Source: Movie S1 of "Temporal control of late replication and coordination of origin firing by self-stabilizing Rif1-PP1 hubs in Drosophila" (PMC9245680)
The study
The authors film living Drosophila embryos at the midblastula transition (nuclear cycle 14) and test how Rif1, a replication inhibitor that recruits the phosphatase PP1, and S-phase kinases relate to replication timing.

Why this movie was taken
It compares embryos injected with buffer (top row) or with Cdc7i (XL413, bottom row), an inhibitor of Cdc7, the kinase subunit of DDK. Embryos come from Rif1-EGFP/Rif1-knockout mothers, so they have one dose of functional Rif1. Left, green: Rif1-EGFP, which can form nuclear foci at satellite DNA. Right, magenta: mCherry-PCNA, which is nuclear and gathers at sites of active replication. The areas are near the cephalic furrow, anterior to the left. The methods describe stacks of 11 planes, 1 µm apart. The printed clock runs from 00:00 to 136:00 (min:s), about 2 min per frame; the top panels are black in the last frame, probably because that recording is shorter. Scale bar 10 µm.

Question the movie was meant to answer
Does inhibiting Cdc7 change the behaviour of Rif1 foci and of PCNA during cycle 14, and if so how and when?

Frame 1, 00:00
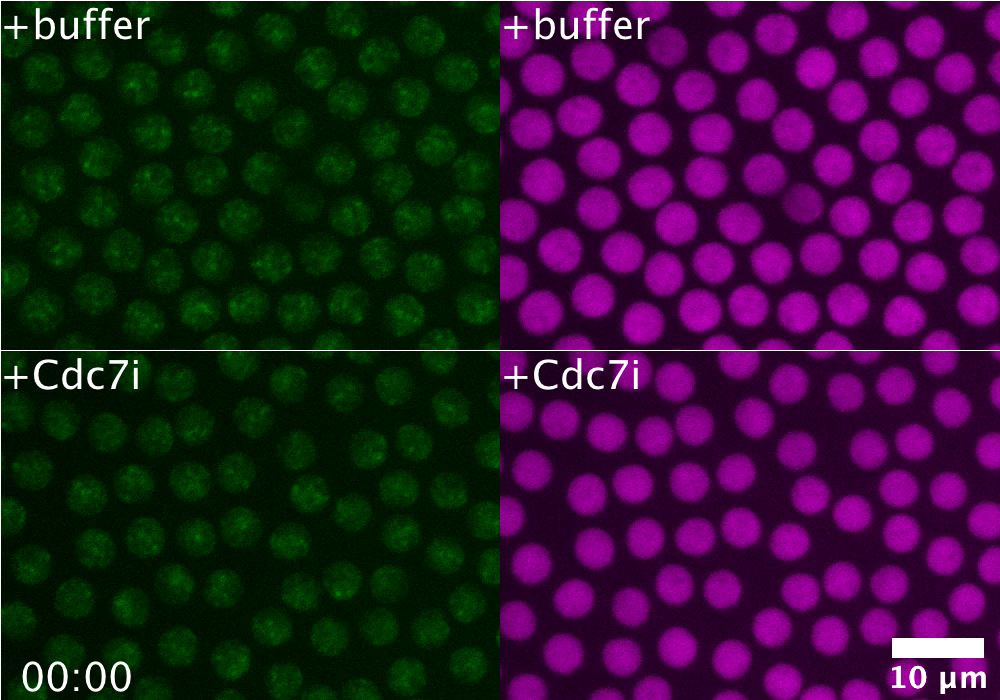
The embryo is a syncytium here: nuclei share one cytoplasm beneath its surface, and cellularization comes during cycle 14. Earlier S phases are short because all sequences replicate almost together. From other work, cycle 14 S phase lengthens because Rif1 binds satellite DNA and, through PP1, probably opposes the DDK phosphorylation that lets MCM helicases start replication. Satellites normally shed Rif1 at different times and then replicate, gathering PCNA, the polymerase clamp. The experiment removes DDK activity with XL413 to ask whether Rif1 release and late replication depend on this kinase, in embryos with a single functional Rif1 dose.

In both embryos the nuclei are in interphase: they are round, about 4–5 µm across, and retain PCNA against dark cytoplasm. PCNA fills them almost evenly, so no late-replicating foci stand out; this could be widespread early replication or mostly unbound clamp. Their packing suits cycle 14, probably early, although one frame cannot establish the cycle. Rif1 is already nuclear, with small, weak foci that may mark satellites beginning to recruit it. They are somewhat clearer in the buffer embryo, but PCNA is also brighter there, so this starting difference may reflect expression or imaging depth rather than Cdc7 inhibition.

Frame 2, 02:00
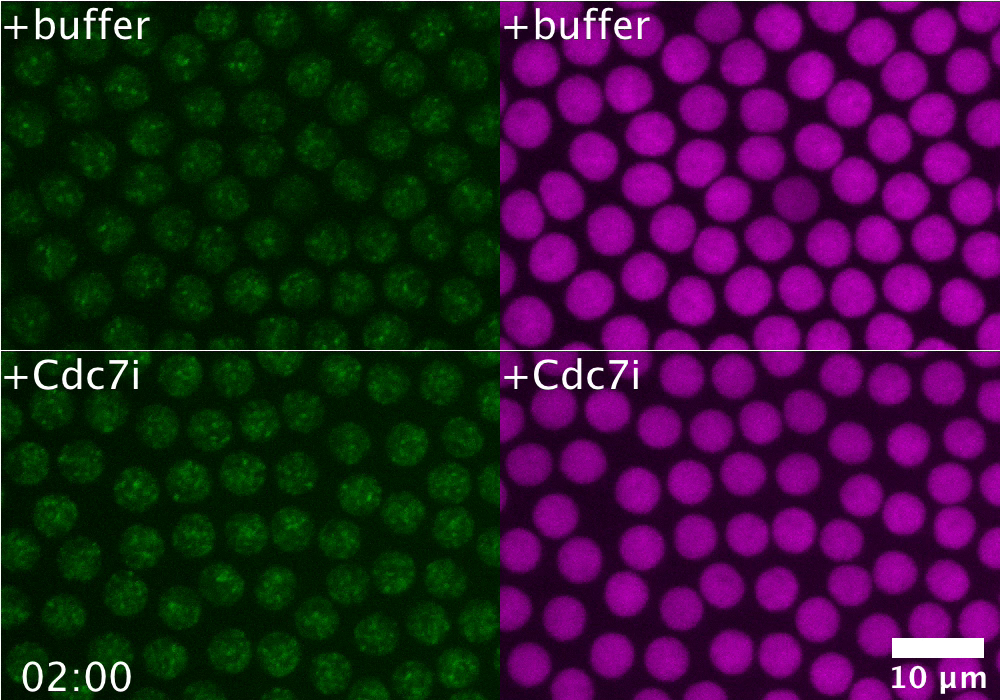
The nuclei in both embryos are swelling. Their diameters increase by about 12% in two minutes, from 4.3 to 4.8 µm in the control and from 4.0 to 4.5 µm with the inhibitor, while they stay round and PCNA drains slightly from the cytoplasm. This fits early interphase, when nuclei rebuilt after mitosis import protein and their chromatin decondenses. Inhibited nuclei grow as much as controls, so this step seems not to need Cdc7 activity, assuming the drug is already acting.

Rif1 is gathering into foci in both, but inhibited nuclei already draw ahead. They go from about four to nine clear foci each and their Rif1 signal strengthens, while control nuclei go from about five to seven and their overall signal slips. A small difference in age after mitosis could produce this, and background also rises in the inhibited recording, so focus may contribute. Rif1 is probably loading onto satellite chromatin, which would not require Cdc7; active DDK in the control may already be limiting it.

PCNA remains nearly even, without late-replication foci, so the movie does not yet show any difference in replication between the treatments.

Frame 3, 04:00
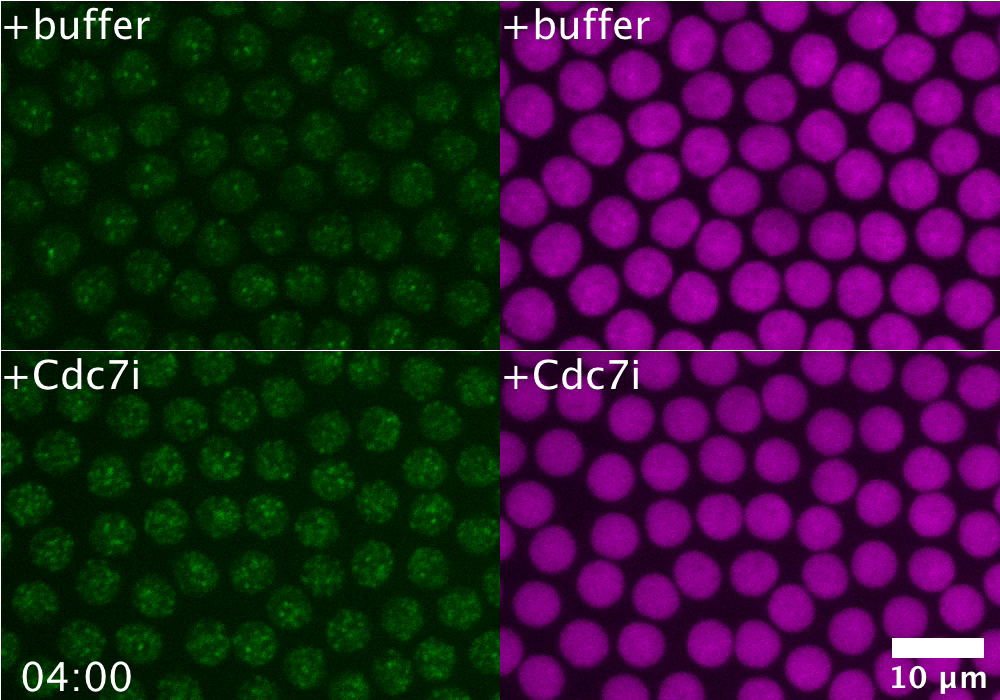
The two embryos keep the Rif1 difference that appeared at 02:00, and Rif1 is now being concentrated rather than simply added. With Cdc7 inhibited, foci stand out about a fifth more strongly and number about ten per nucleus, yet the mean nuclear signal dips as the nuclei expand, so Rif1 is probably moving from haze onto satellites. Control nuclei hold about seven clear foci over a fainter haze, and their overall Rif1 signal has slipped slightly. One reading is that Rif1 loads onto satellites in both, but active DDK in the control already limits it or starts removing it from the earliest ones. Different ages after mitosis, expression or focal depth could give the same pattern; individual foci would have to be seen disappearing.

Nuclei in both embryos are still enlarging, by about 5%, so import and chromatin decondensation probably continue without Cdc7 activity. PCNA is smooth in inhibited nuclei and at most faintly mottled in controls. Neither shows distinct late-replication foci, so an effect on replication itself is not yet evident.

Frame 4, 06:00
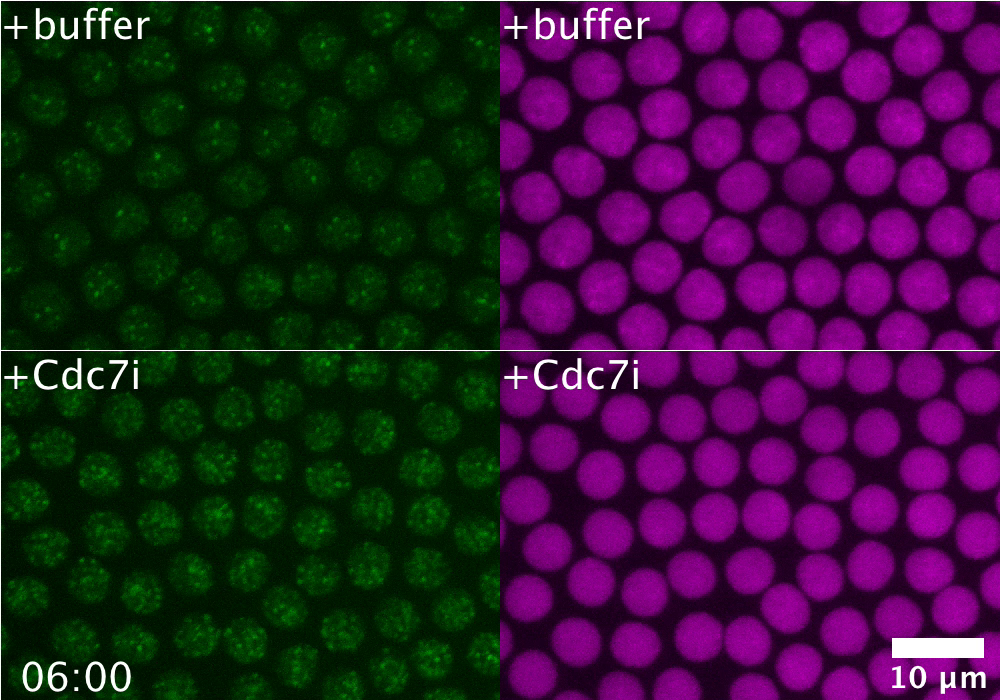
The two embryos keep the Rif1 difference seen at 04:00, and it has not widened much. Control nuclei hold about seven clear Rif1 foci over a haze that is, if anything, slightly fainter. Inhibited nuclei keep about eleven on a stronger background, but their earlier rise is levelling off. Rif1 loading may be nearing its plateau without Cdc7 activity, while DDK could be restricting it in the control. The nuclei shift too much between frames to show any one focus being lost.

PCNA stays smooth in inhibited nuclei, whereas some control nuclei show faint, broad patches. These could be early signs of replication becoming regional, but they are too weak to call late-replication foci. Nuclei swell only slightly more in both embryos, by about 3%.

Two neighbouring control nuclei remain about a fifth low in PCNA. Their Rif1 is also low, by about a tenth now and by much more in the upper one at first. A shared loss fits nuclei lying deeper or partly shaded, so they need not differ biologically, although a delayed division remains possible.

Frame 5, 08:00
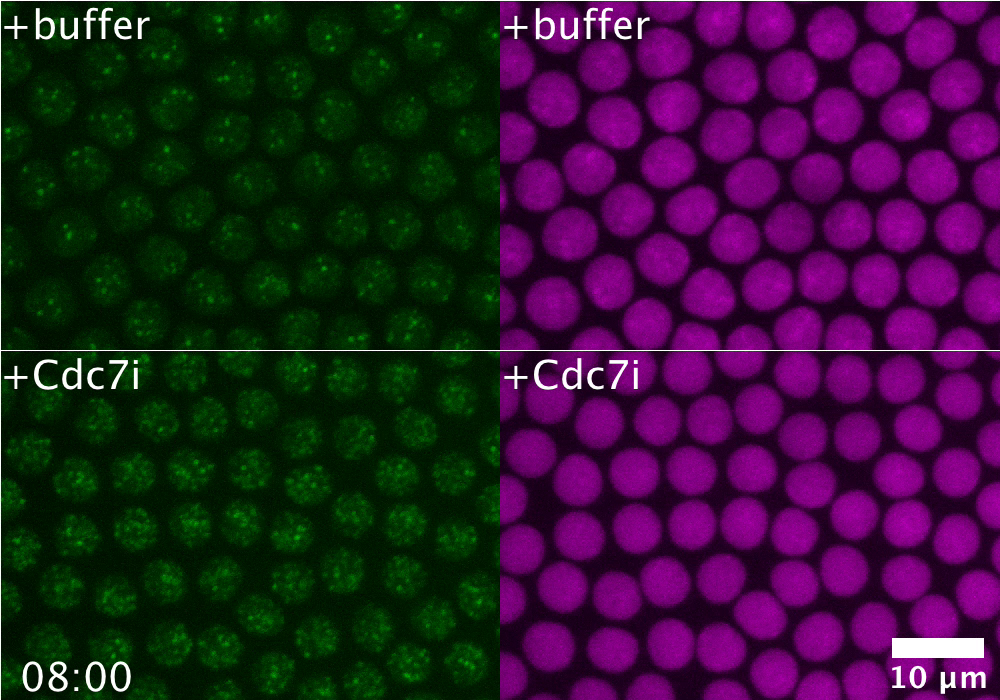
Control nuclei are sharpening Rif1 at their main sites. Their strongest foci stand out more than at 06:00 while the haze between them dims slightly, but the number of clear foci, between six and seven, has barely changed. Inhibited nuclei still carry about eleven on a stronger background, with little net gain, which supports the plateau suggested earlier. Rif1 may be redistributing from weakly bound chromatin onto satellites that hold it best, or neighbouring satellites may be clustering. If DDK is driving release in the control, the weakest or earliest satellites would probably lose Rif1 first, but no loss can be followed yet.

PCNA is a little patchier in several control nuclei and stays smooth in inhibited ones. That the contrast has now lasted two frames makes noise less likely, and regional replication may be starting in the control. Smooth PCNA does not show that replication is blocked, since unbound clamp would look the same. Nuclear size barely changes in either embryo, so the early swelling has slowed. The two PCNA-poor control nuclei remain dim.

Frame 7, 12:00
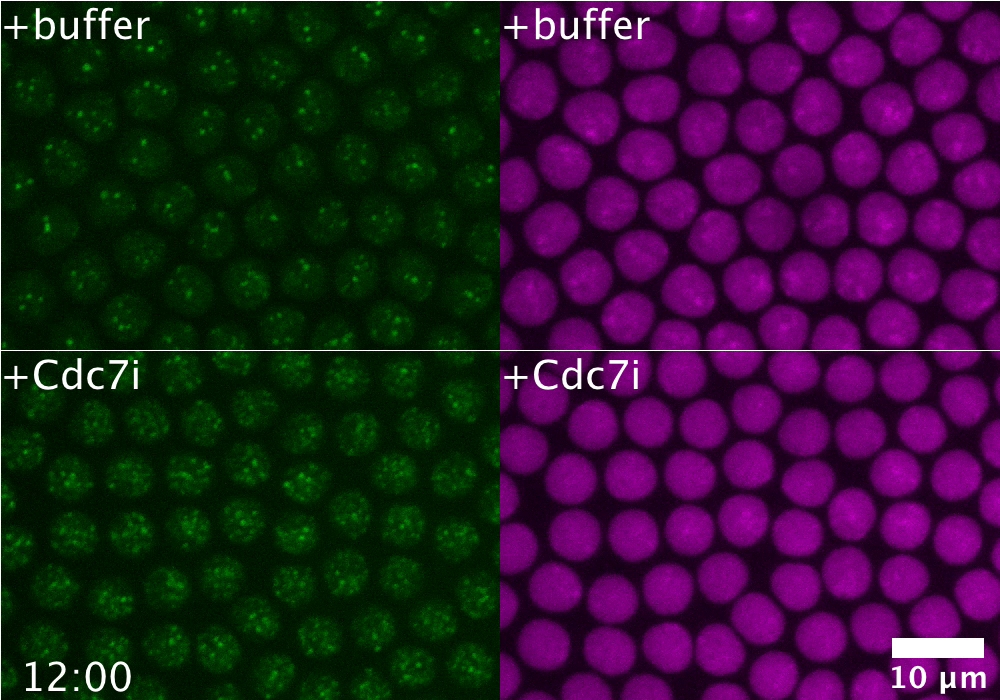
Control nuclei are now concentrating replication in particular regions. PCNA gathers into small bright patches that stand out from 10:00 and are stronger by 12:00, while the nucleoplasm between patches dims slightly. This probably means that much of the early-replicating chromatin is finished and clamp is loading on later sequences, perhaps the first satellites. Rif1 fits that order: clear foci begin to decline, from six or seven to about five per nucleus, leaving compact ones that probably mark satellites still held back. The PCNA patches coincide with remaining Rif1 foci no more often than chance, so they are not simply the sites that still hold Rif1; whether they occupy sites that have just lost it is not resolved.

Inhibited nuclei keep their roughly ten Rif1 foci and stronger background almost unchanged, and PCNA stays largely smooth, with faint spots in some nuclei. The treatments therefore now differ in PCNA as well as Rif1, as expected if DDK promotes Rif1 release and the start of later replication. A delay is as possible as a block, and a younger embryo could also lag.

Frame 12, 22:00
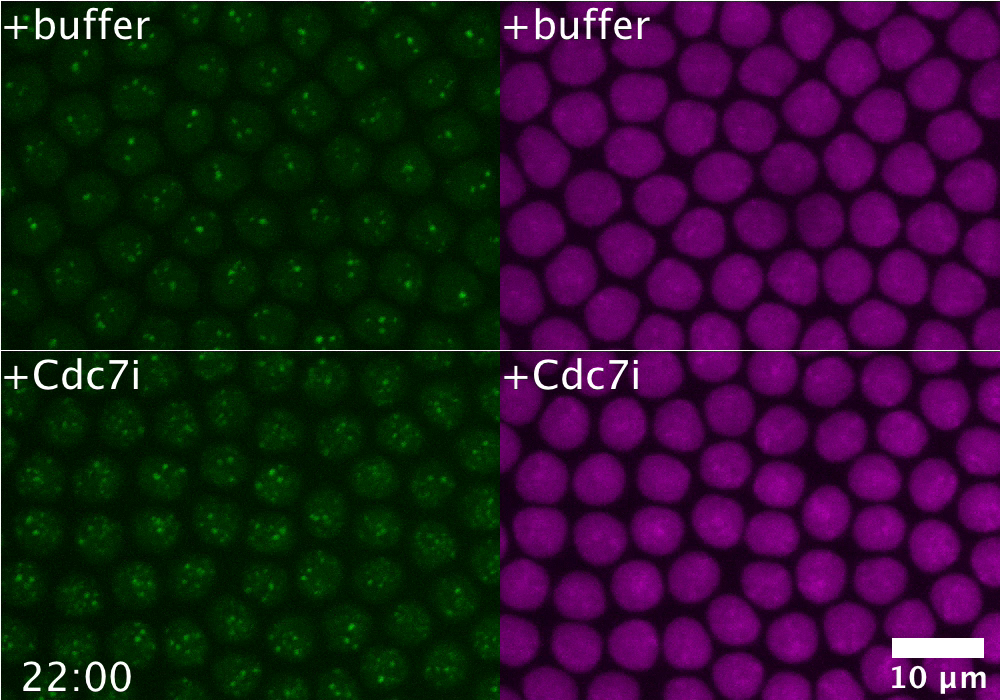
Control nuclei seem to finish one regional wave of replication and enter a lull, with their latest satellites still held back. Their PCNA patches are strongest at 14:00–16:00, then fade through 18:00–20:00, leaving nearly even, dimmer PCNA by 22:00. The clamp has probably been unloaded from finished sequences. Three or four compact Rif1 foci remain in most nuclei over a very faint haze, which fits satellites where Rif1-PP1 still keeps MCM helicases inactive. General PCNA dimming may include bleaching, but that would not selectively erase the patches.

Inhibited nuclei are now changing too: small Rif1 specks and the background decline gradually, leaving six or seven clear foci, as many as controls had at 08:00. PCNA spots appear in more nuclei from about 14:00 and are strongest around 18:00–22:00, weaker than the control's and some seven minutes later. Regional replication is therefore delayed rather than blocked so far, perhaps through residual DDK or another S-phase kinase, while Rif1 already lags by about twice as long. An age difference between the embryos could still contribute.

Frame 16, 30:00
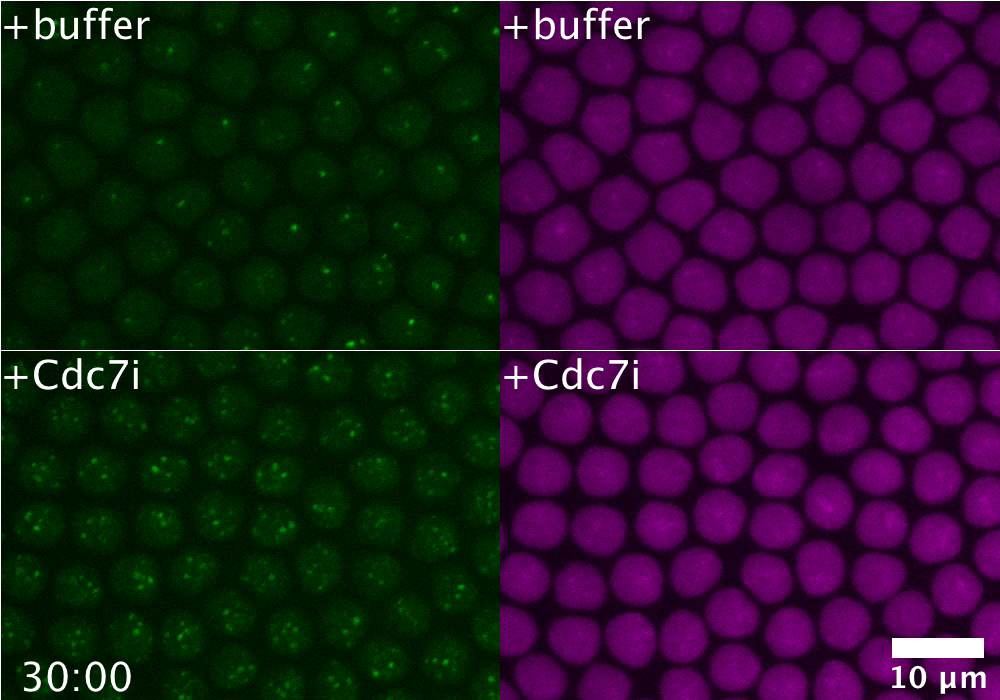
Control nuclei are now releasing Rif1 from their last, most resistant satellites. Most held three or so foci at 22:00; by 30:00 most keep only one or two and about one in seven has none. The empty nuclei are anterior, where a third have lost every focus while all posterior ones retain some, so release is not synchronous. In one anterior nucleus, a compact PCNA spot emerges exactly where a bright Rif1 focus sits, at 24:00; the Rif1 fades and is gone by 30:00 while PCNA persists. This is the first traceable case here of Rif1 loss coupled to probable late-satellite replication. The two briefly overlap, although in other work PCNA follows Rif1 loss within a minute (PMC5963817); a projection sampled every two minutes could merge those steps or neighbouring satellites. Other faint PCNA spots in this period also coincide with Rif1 foci two to three times as often as chance, unlike the first wave.

Inhibited nuclei still carry about five clear Rif1 foci each, with slow weakening of the background and smaller specks. Their PCNA spots weaken in most nuclei, suggesting that an earlier regional wave is ending while Rif1-marked satellites remain held back. The lag in Rif1 release is widening, which makes an age offset alone less convincing and fits a need for Cdc7 activity.

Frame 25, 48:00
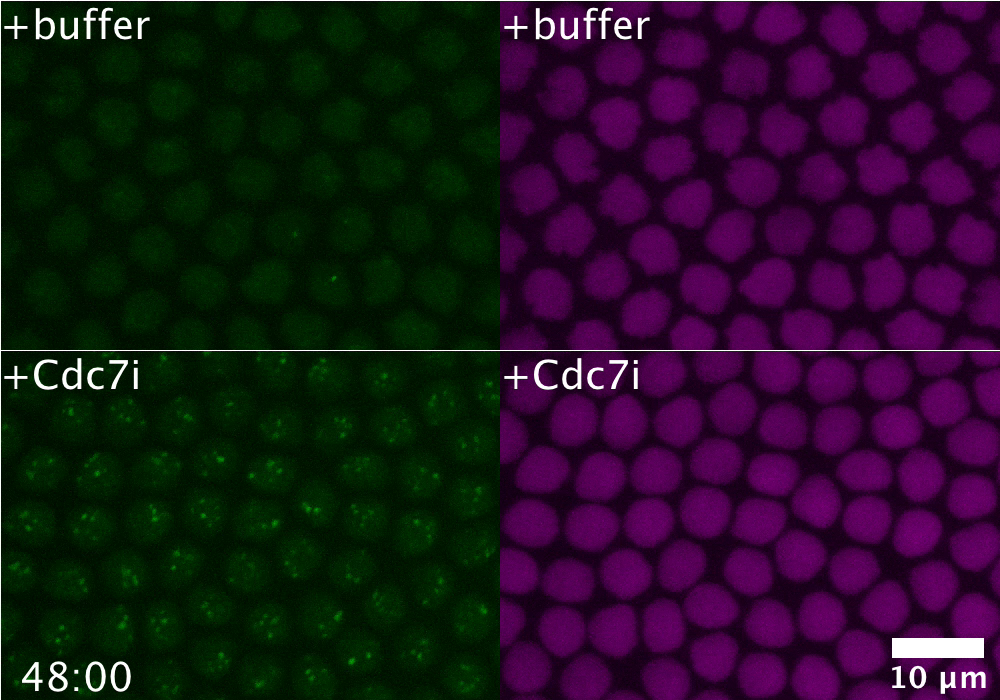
Control nuclei have released Rif1 from almost all their satellites. Half still held a focus at 36:00 and about a quarter at 40:00, none of them anterior; one clear and one faint focus remain by 48:00. PCNA is even in nearly all nuclei, so cycle 14 replication is probably close to finished there. An exception is one PCNA-poor nucleus, where a bright Rif1 focus vanishes between 40:00 and 42:00 and a faint PCNA spot appears at 48:00, perhaps the last satellite being copied.

Inhibited nuclei still hold about four compact Rif1 foci each, although small specks and haze decline a little. Their last PCNA spots fade by about 40:00 and no new ones follow. Without Cdc7 activity, Rif1-PP1 probably keeps these satellites unreplicated rather than merely late by the original offset.

From about 44:00, control nuclei become lobed, as nuclei do during cellularization in other work when envelope proteins such as Kugelkern accumulate, and they narrow from 5.4 to about 5.1 µm, perhaps because they are lengthening inward. Inhibited nuclei stay smooth and nearly full width, so a younger embryo or slower development still contributes as a possible explanation.

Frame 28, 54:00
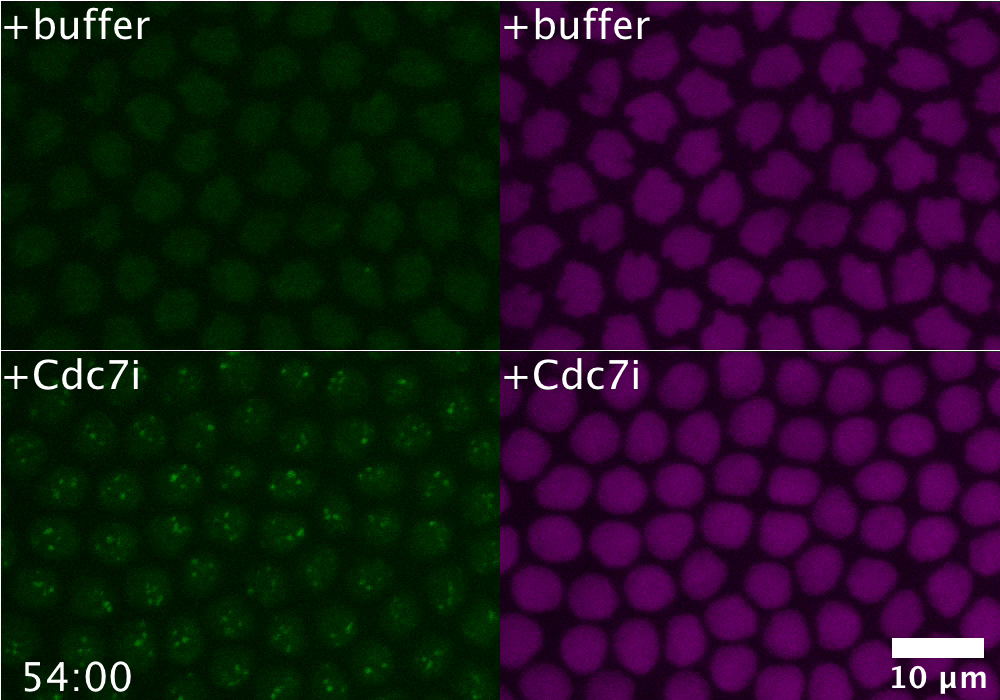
Control nuclei have nearly completed Rif1 release and are now mainly being reshaped. Their outlines deepen from shallow scallops into clear notches and lobes by 54:00, after narrowing to about 4.9 µm. In other work, Kugelkern and lamin loosen and expand the envelope while microtubule bundles press into it during cellularization, so the control has probably moved further into that process. The last clear Rif1 focus dims but survives, while the faint one in a PCNA-poor nucleus is no longer distinct. The PCNA spot in the neighbouring PCNA-poor nucleus is brightest at 50:00 and gone by 54:00, probably a brief satellite replication; elsewhere PCNA stays even.

Inhibited nuclei keep clusters of Rif1 foci, and their PCNA shows no replication foci. Rif1-PP1 is probably still holding satellite origins inactive. They now carry as many clear foci as controls had at 22:00, a lag of some 30 minutes, whereas their first PCNA patches lagged by only about seven, so a fixed age difference cannot easily explain the hold. They too start to narrow, by about 5%, roughly ten minutes after the controls, but their smooth outlines still suggest that development itself may be slower.

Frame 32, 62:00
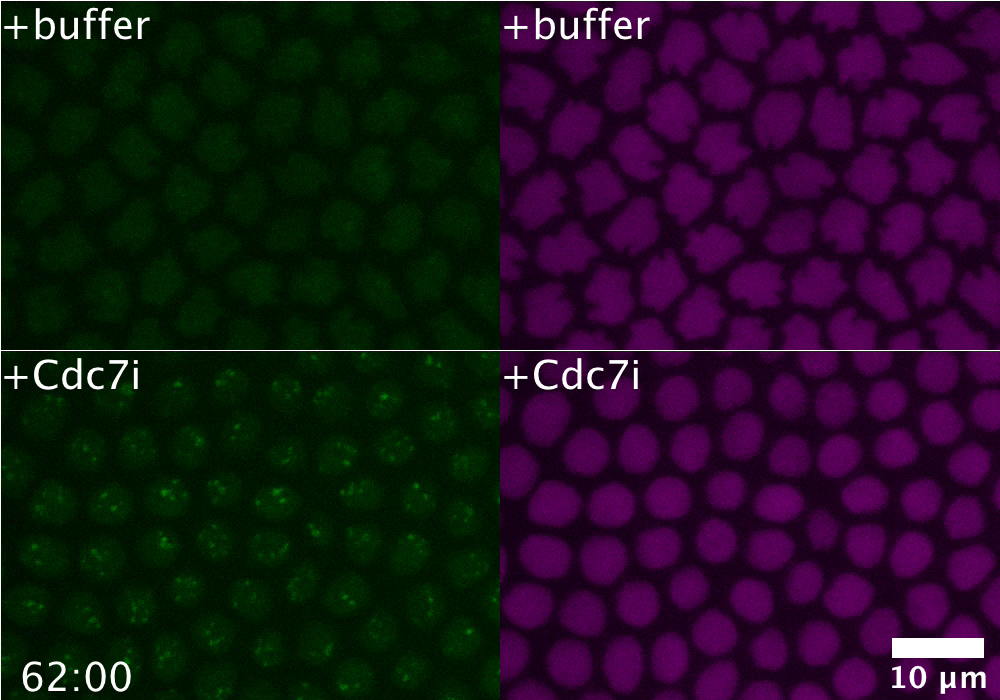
Control nuclei complete the visible Rif1 release: the last clear focus is still present at 56:00 and no longer distinct by 58:00, with no replacement by 62:00. No convincing PCNA focus follows, so this satellite's replication is not captured. Lobes keep deepening and the nuclei widen again to about 5.2 µm, consistent with advancing cellularization.

Inhibited nuclei still hold Rif1 in about three compact foci each, somewhat dimmer but not clearing, and their PCNA remains even. This is consistent with satellites still held unreplicated, although even PCNA alone cannot prove it.

What changes is their geometry. Inhibited nuclei narrow by a further 6%, about a tenth since 48:00, widening the cytoplasm between them without gaining lobes. Controls narrowed by the same fraction between 40:00 and 52:00, so this looks like a normal step reached some ten minutes late. In other work, nuclei elongate along the apical-basal axis during cellularization, which would narrow them in this view; sinking toward the edge of the stack could do the same. One nucleus shrinks and dims much more than its neighbours, so it is probably dropping below the nuclear layer, perhaps because it is damaged.

